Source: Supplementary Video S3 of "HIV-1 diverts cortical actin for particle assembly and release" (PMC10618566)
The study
The authors ask whether the actin layer under the plasma membrane plays a part in HIV-1 assembly and release. They use infected CD4 T cells and cell-free model membranes, on which they follow the viral structural protein Gag and the lipid PI(4,5)P2, which Gag binds.

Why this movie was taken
It is part of the model membrane work. There are no cells: the surface is a flat supported lipid bilayer on glass (Egg-PC, brain PS and brain PI(4,5)P2). Red is the fluorescent lipid PI(4,5)P2-Atto647N in the bilayer; green is purified recombinant HIV-1 Gag lacking its myristate (myr(-)Gag), labelled with Alexa 488 and injected into the buffer above. Overlap of red and green appears yellow. Single merged panel; Videos S1 and S2 show the red and green channels separately. Actin is not mentioned for this movie, so it is probably a bilayer without actin. Frame interval, exact injection time and scale are not given. The lower half of the last frame is black, probably an incomplete scan.

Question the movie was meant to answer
After Gag is added, does the distribution of Gag and of PI(4,5)P2 on the membrane change, and how do the two signals relate in space and time?

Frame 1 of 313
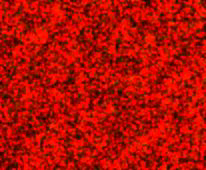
This system reduces HIV-1 assembly to two partners: a fluid lipid bilayer on glass and purified Gag in the buffer above it. In infected cells, Gag is known to reach the inner leaflet of the plasma membrane through its matrix domain, whose basic patch grips the headgroup of PI(4,5)P2, while an N-terminal myristate inserts into the lipid. Capsid-domain contacts then join Gag molecules into a curved lattice. The Gag used here lacks myristate, so charge should do much of the work of bringing it to the membrane: PI(4,5)P2, with several negative charges, and the more weakly charged PS. Charge need not be the whole story, because Gag without myristate also adsorbs to uncharged bilayers [PMC11429625]. Because the lipids can diffuse, the experiment can ask whether Gag merely settles on existing PI(4,5)P2 or gathers the lipid around itself as it multimerises, without help from other cell proteins.

At this point PI(4,5)P2-Atto647N covers the whole bilayer, with no sharply bounded domains. The fine grain is probably mostly detection noise, and a few slightly brighter patches may be modest local enrichment or uneven membrane. Gag-Alexa 488 contributes only faint, scattered signal and forms no distinct clusters, so little Gag appears to be bound. The membrane is therefore close to a baseline state, although one frame cannot show whether Gag has already been injected.

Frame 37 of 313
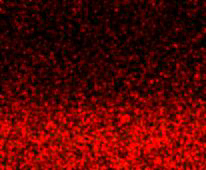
The bilayer stays at baseline for most of this interval: PI(4,5)P2 remains spread over the whole membrane at a steady level, and Gag's faint signal neither climbs nor gathers into foci. Most of the grain changes from frame to frame and is noise, but a weak pattern underneath it is fixed: small PI(4,5)P2-rich spots, the strongest about a quarter brighter than their surroundings, keep their places without growing. The same spots show faintly in the Gag channel. They may be extra membrane, such as adsorbed vesicles, or lipid held by the glass, with some leakage between channels. The membrane is thus not perfectly even before any Gag assembly is seen.

The sudden loss of PI(4,5)P2 signal across about half the field in the current frame is probably not lipid leaving the membrane. It grades smoothly across the whole width of the field, with no torn edge or hole, and no Gag accumulates where the lipid dims. A brief loss of focus during a line-by-line scan would explain it, perhaps because adding Gag disturbed the chamber, though the frame does not show the injection itself. Quick, uniform recovery would support this; a lasting dark area would instead suggest bilayer damage.

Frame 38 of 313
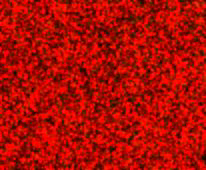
The bilayer is intact: PI(4,5)P2 signal is back across the whole membrane within a single frame, as bright where it had dimmed as elsewhere, with no hole or boundary left behind. Lipid that had really left would have to diffuse back in from the edges, and a torn bilayer would leave a scar, so this uniform recovery supports the earlier reading of a brief focus loss, probably from a disturbance of the chamber.

PI(4,5)P2 shows no new clusters. Gag's faint, diffuse signal also returns, to slightly less than its level before the disturbance, and forms no foci. It has therefore come back with the focus rather than risen, which gives no sign that Gag has just arrived. A steady rise in Gag over the next frames would still support injection at about this time.

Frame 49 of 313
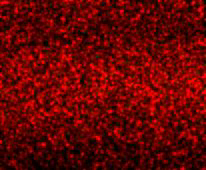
The bilayer stays at baseline for almost the whole interval. PI(4,5)P2 remains spread over the membrane, with only the same weak fixed spots, and Gag's faint signal neither climbs nor forms foci. The steady Gag rise that would have placed injection near the first disturbance did not appear, so that disturbance is not good evidence for Gag arriving, although slow or sparse binding could go undetected.

PI(4,5)P2 then dims abruptly within a frame or two, more in the first and last parts of the scan than in the middle. Broad bands across the whole field again suggest that focus drifted during the line-by-line scan, perhaps because the chamber was touched or liquid was added. Bleaching should build up gradually, and quenching or lipid extraction by Gag should come with more bound Gag, yet Gag's signal is no stronger here. Lipid loss is therefore unlikely, but only recovery of the signal can show that the membrane survived.

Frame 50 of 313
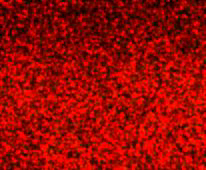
The bilayer survived the second disturbance. PI(4,5)P2 is bright again where it had dimmed most, in the last part of the scan, while the first part is still dim and brightens gradually along the scan. If the lines are read in that order, as the incomplete last frame suggests, the dim end of the previous scan and the dim start of this one are neighbours in time. They would be one focus loss that recovered partway through this frame, not two damaged strips of membrane. Lipid refilling a depleted area by diffusion should advance from its edges, and nothing here shows such a front. This strengthens the case against lipid loss, though the first-scanned strip has yet to recover.

Gag is faintly visible between the lipid grains, as after the first refocusing, but forms no foci and does not track PI(4,5)P2. Restored focus or noise could explain this as well as sparse binding, so neither clustering nor lipid recruitment is evident yet.

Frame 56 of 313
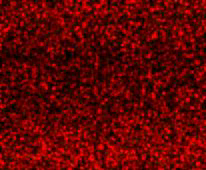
The bilayer recovered fully from the second disturbance: PI(4,5)P2 returned across the whole membrane, including the first-scanned strip still in doubt, and stayed there for several frames. That strip was therefore not damaged. While the membrane was steady, PI(4,5)P2 formed no new clusters, and Gag's faint signal neither rose nor gathered into foci.

PI(4,5)P2 then dims a third time, and for longer, across two scans. The dimming deepens late in the first, eases, deepens again partway through the current one and partly recovers toward its end. Such reversals within seemingly intact membrane fit wavering focus better than bleaching or lipid loss. Gag's faint signal falls too, which argues against bound Gag quenching or extracting the lipid. The closer spacing of the disturbances suggests chamber handling, possibly around injection, but a focal plane drifting into Gag-rich buffer would probably show a diffuse Gag haze, and none appears. Gag may not yet have arrived, or may be too dilute to detect.

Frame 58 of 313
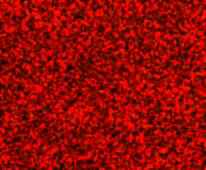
The bilayer has come through its third and deepest disturbance intact. PI(4,5)P2 first dims further across nearly the whole membrane, then returns everywhere one frame later to about 85% of its usual level, including the earliest-scanned lines, with no hole or advancing front. Lipid extracted into the buffer could hardly be replaced so evenly in one step, and quenching by Gag would require the protein to bind and let go everywhere at once. Lost and regained focus remains the simplest explanation.

Gag's faint, diffuse signal fades and returns together with PI(4,5)P2, which places much of it in the membrane plane rather than in free Gag deep in the buffer. It has never exceeded its level at the start of the movie, so it is probably mostly background at the surface or leakage between channels rather than Gag accumulating by charge. Gag still forms no foci, and PI(4,5)P2 gains no new enrichment beyond its weak fixed spots, so there is no sign yet of multimerisation or lipid recruitment. A Gag rise that outlasts the refocusing would point to real binding.

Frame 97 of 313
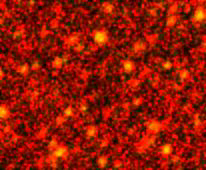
Gag is now assembling into clusters on the bilayer, and PI(4,5)P2 is concentrating with it. The membrane stays at baseline until about frame 71; then Gag's first sustained rise begins, and within a few frames several foci carry both signals. They grow over many frames instead of appearing full size, and about 40 are visible by the current frame. This favours nucleation followed by continued Gag capture over ready-made aggregates landing. One broad, elongated patch tightens into a compact, Gag-richer spot. Diffuse Gag between foci also rises, so some Gag probably binds without joining visible clusters.

PI(4,5)P2 between foci, steady until Gag appeared, falls by about a fifth. Diffusing lipid trapped by Gag's basic matrix domains would do this; bleaching alone would not be expected to start then. Some of the earlier fixed PI(4,5)P2-rich spots sharpen but hold little Gag, while others gain Gag foci. The large upper cluster forms where no enrichment existed. Gag therefore does not need a lipid-rich spot to start, though it may favour some. In most new foci the two signals rise too closely together to order. The delay makes injection around the third disturbance plausible.

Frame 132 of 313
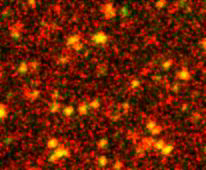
Gag clusters are maturing, and the membrane around them is losing PI(4,5)P2. The number of foci peaks at about 50. Lasting clusters keep a strong PI(4,5)P2 signal while the lipid signal between them falls by more than a quarter, and several gain half again to twice as much Gag. Uniform bleaching or defocus should dim both places, so this selective change supports continued lipid trapping by multimerising Gag. The visible clusters cover less than a tenth of the membrane and do not obviously account for all the lost lipid signal. Self-quenching of crowded labelled lipid is another possibility: in other work, labelled PI(4,5)P2 on supported bilayers dimmed as Gag self-assembled [PMC5180241]. Bleaching may add to it.

Clusters are not all fixed. One that had stood apart drifts step by step to a row of neighbours, touches one and separates again without fusing. Its path can be followed from frame to frame, so it diffuses on the bilayer rather than detaching and landing again. A bright first-formed cluster near the edge disappears within one frame, by detachment or by leaving the field.

A few Gag-rich spots show little PI(4,5)P2, while several of the pre-existing lipid spots still hold little Gag. Co-clustering is therefore common but not strictly proportional.

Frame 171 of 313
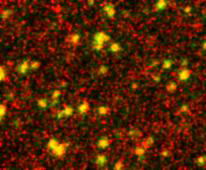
Gag clusters have shifted from a phase of frequent nucleation to one of rearrangement: their number stays roughly steady while some split, move, meet or disappear. The large upper cluster, already elongated, parts into a compact cluster and a smaller satellite that then roams beside it. Their combined Gag is about unchanged, so this is separation rather than loss, probably of two assemblies that had been touching. The mobile cluster beside the row wanders away and then returns part of the way, while its neighbours barely move. The lower-left clusters draw together into a closely touching pair that remains two-lobed, so contact need not mean rapid fusion.

A bright first-formed cluster beside the broad PI(4,5)P2-rich patch leaves its place within two frames. A similarly bright focus is then seen farther toward the field edge for two frames, so it probably came loose and moved away. The patch itself shrinks to a few spots, one with clear Gag.

PI(4,5)P2 between clusters falls by another quarter. Most lasting clusters gain a little Gag and lose little or only some lipid signal, so their richer Gag-to-lipid balance reflects both continued Gag capture and lipid dimming. Atto647N bleaching or self-quenching could contribute to the dimming.

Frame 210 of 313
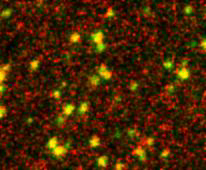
The Gag-PI(4,5)P2 assemblies keep rearranging, and their number begins to fall as losses outpace new foci. The mobile cluster that had returned to the row's end now leaves it and moves in irregular steps to a small focus that has stayed nearly still, forming a lobed group with it; a third focus appears beside them. The satellite of the large upper cluster wanders off, then comes back to touch it at a different point. Both lipid and protein signals travel together, which supports Gag multimers diffusing with their bound PI(4,5)P2.

The lower central cluster, long nearly stationary, shifts sideways, so pinning on the glass is at most temporary for some clusters. The lower-left pair remains two-lobed, suggesting that Gag lattices touch without readily blending as liquid droplets would, although unresolved separate clusters would look the same.

Several foci vanish, including one left of the row, through detachment, dispersal or merging. PI(4,5)P2 between clusters dims by about a sixth more, with bleaching and self-quenching still possible contributors.

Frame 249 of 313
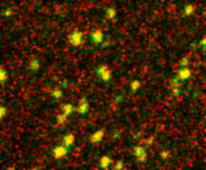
The Gag-PI(4,5)P2 assemblies are still making and breaking contacts, and their number keeps falling slowly. The mobile cluster and its small partner separate, rejoin, part again and end touching, while the third focus beside them is soon lost. In the lower-left pair, one lobe swings around the other to its opposite side. Two clusters diffusing in the bilayer under weak adhesion would move this way, whereas two lobes of one rigid Gag lattice should turn as a unit, so the pair is probably two separate assemblies.

The satellite of the large upper cluster moves around its edge and then is gone within one frame. The neighbouring cluster to the left grows gradually, before and after this loss, to roughly half again its Gag signal. It makes no jump when the satellite vanishes, so it probably gains Gag from the buffer or from small diffusing clusters rather than by capturing the satellite whole. A focus beside the large right-hand cluster also fades, through detachment or dispersal.

PI(4,5)P2 remains concentrated with Gag in the main clusters, and the membrane between them changes little, suggesting that lipid redistribution has slowed.

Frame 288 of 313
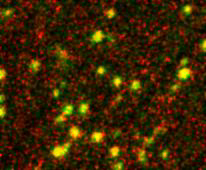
The Gag-PI(4,5)P2 assemblies remain dynamic, and one of the largest breaks loose. The upper left cluster holds its place and its Gag signal for most of the interval, then leaves its site within about two frames. A cluster equally rich in Gag and PI(4,5)P2 then turns up at one new place after another nearby, sometimes shifting two or more of its own widths between frames and once touching the mobile pair; in other frames, as at the end, only a diffuse patch is seen. This is most likely the same cluster, freed and diffusing fast enough to blur during the line scan, although an aggregate skimming just above the membrane could look similar. Its equally bright neighbour stays still, so anchoring to the bilayer or glass, and not size alone, probably decides which clusters move.

The lower-left pair now parts. A thin bridge lengthens between the lobes, then one stands alone and a short projection stays on the other, supporting two weakly adhering assemblies. Whether the bridge is a stretched contact or a small third cluster is unresolved. The mobile cluster and its partner stay close, then separate late.

PI(4,5)P2 stays with Gag in moving clusters, while the membrane between them changes little.

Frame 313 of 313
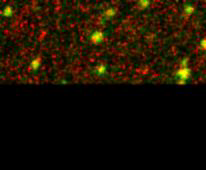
The Gag-PI(4,5)P2 assemblies end the movie still forming and breaking contacts on a fluid bilayer. The lobe that had parted from the lower-left assembly returns to its projection, stays in contact for many frames, then moves off again as a separate body, farther than before. Reversible contact of this kind suggests weak adhesion rather than liquid-like fusion. The mobile cluster rejoins and leaves its partner more than once and is then lost; a similar focus briefly appears above, but identity is uncertain. The freed upper-left cluster is seen as a blurred patch, briefly as a compact focus, and then only faintly. An equally bright focus shows at the left edge for about two frames and could be this cluster or another passing through, so some gains and losses are probably traffic across the field.

The last scan stops halfway, so only its upper part is informative: clusters there still carry both signals. Overall, Gag and PI(4,5)P2 go from largely dispersed to co-clustered without myristate or other proteins, consistent with Gag multimers trapping lipid. Some lipid-rich spots were there before Gag rose, so Gag did not create all of the pattern, and because actin is probably absent, the movie cannot test its role.

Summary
The system pairs a fluid bilayer with Gag lacking myristate. From other work, Gag's matrix domain binds PI(4,5)P2 and its capsid domain joins Gag molecules together. Times are frame numbers, since no interval is given.

In frames 1 to 71, PI(4,5)P2 covers the membrane at a steady level with only weak, fixed brighter spots, and Gag is faint. Three brief dimmings (near frames 37, 49 and 55-58) recover evenly, so they are probably focus losses, perhaps from chamber handling. From frames 71-72, foci carrying both signals appear and grow gradually, about 40 by frame 97 and about 50 by frames 116-132, consistent with nucleation followed by Gag capture. PI(4,5)P2 between clusters starts to fall as Gag appears, to under a third of its starting signal by the end, while lasting clusters keep much more of theirs. Lipid trapping explains this contrast. It does not readily explain why the whole field also loses about two thirds of its PI(4,5)P2 signal; self-quenching of crowded label, seen with Gag in other work [PMC5180241], bleaching or lipid loss may contribute. The number of clusters stays near 45-50 until about frame 171, then falls to about 30 by the end, while they split, move, touch, separate or vanish.

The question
The movie answers partly. Both distributions clearly change, from largely dispersed (frames 1 to 71) to co-clustered (frame 97), and the signals stay largely together through frames 132, 210 and 313, even in moving clusters. The match is not strict: several lipid-rich spots hold little Gag throughout, and a few Gag-rich spots show little lipid.

In time, the rise in Gag, the first shared foci and the fall in background PI(4,5)P2 begin together. Some Gag clusters, such as the large right-hand one, form on spots that were already lipid-rich; others, such as the large upper one, form where there was no enrichment. Gag therefore gathers lipid at some sites and may settle on existing enrichment at others. Cause is less certain: the injection is not marked, there is no no-Gag or bleaching control, the lipid signal is clipped in early clusters, and the fixed spots may be extra membrane. Actin's role is not tested.

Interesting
1. Clusters touch and part without blending: a satellite leaves the large upper cluster near frame 150, and the lower-left pair swings around itself, separates by frame 288, rejoins and parts again. This could mean weakly adhering, solid-like Gag lattices. Moderately sure, since resolution is limited. Test: mix clusters preformed with two Gag colours, bleach single clusters to measure exchange, and compare a capsid-contact mutant.

2. Fixed clusters can come loose suddenly. Bright, long-fixed clusters leave their places near frames 131, 145 and 275; after the last, an equally bright cluster roams quickly nearby, while an equally bright neighbour stays put. Anchoring to the glass or to membrane defects, more than size, may set mobility. Fairly sure of the release, unsure of the anchor. Test: track clusters against Gag brightness on glass-supported and polymer-cushioned bilayers, imaging a wider field faster.

3. Some PI(4,5)P2-rich spots precede Gag and stay Gag-poor to the end. They may be adsorbed vesicles, or clustered lipid that Gag without myristate binds poorly; matrix domain without myristate preferred free over clustered PI(4,5)P2 in other work [PMC8262684]. Sure that they precede Gag, unsure what they are. Test: add a second, uncharged lipid dye to see whether they are extra membrane, bleach them to measure exchange, and compare myristoylated Gag.

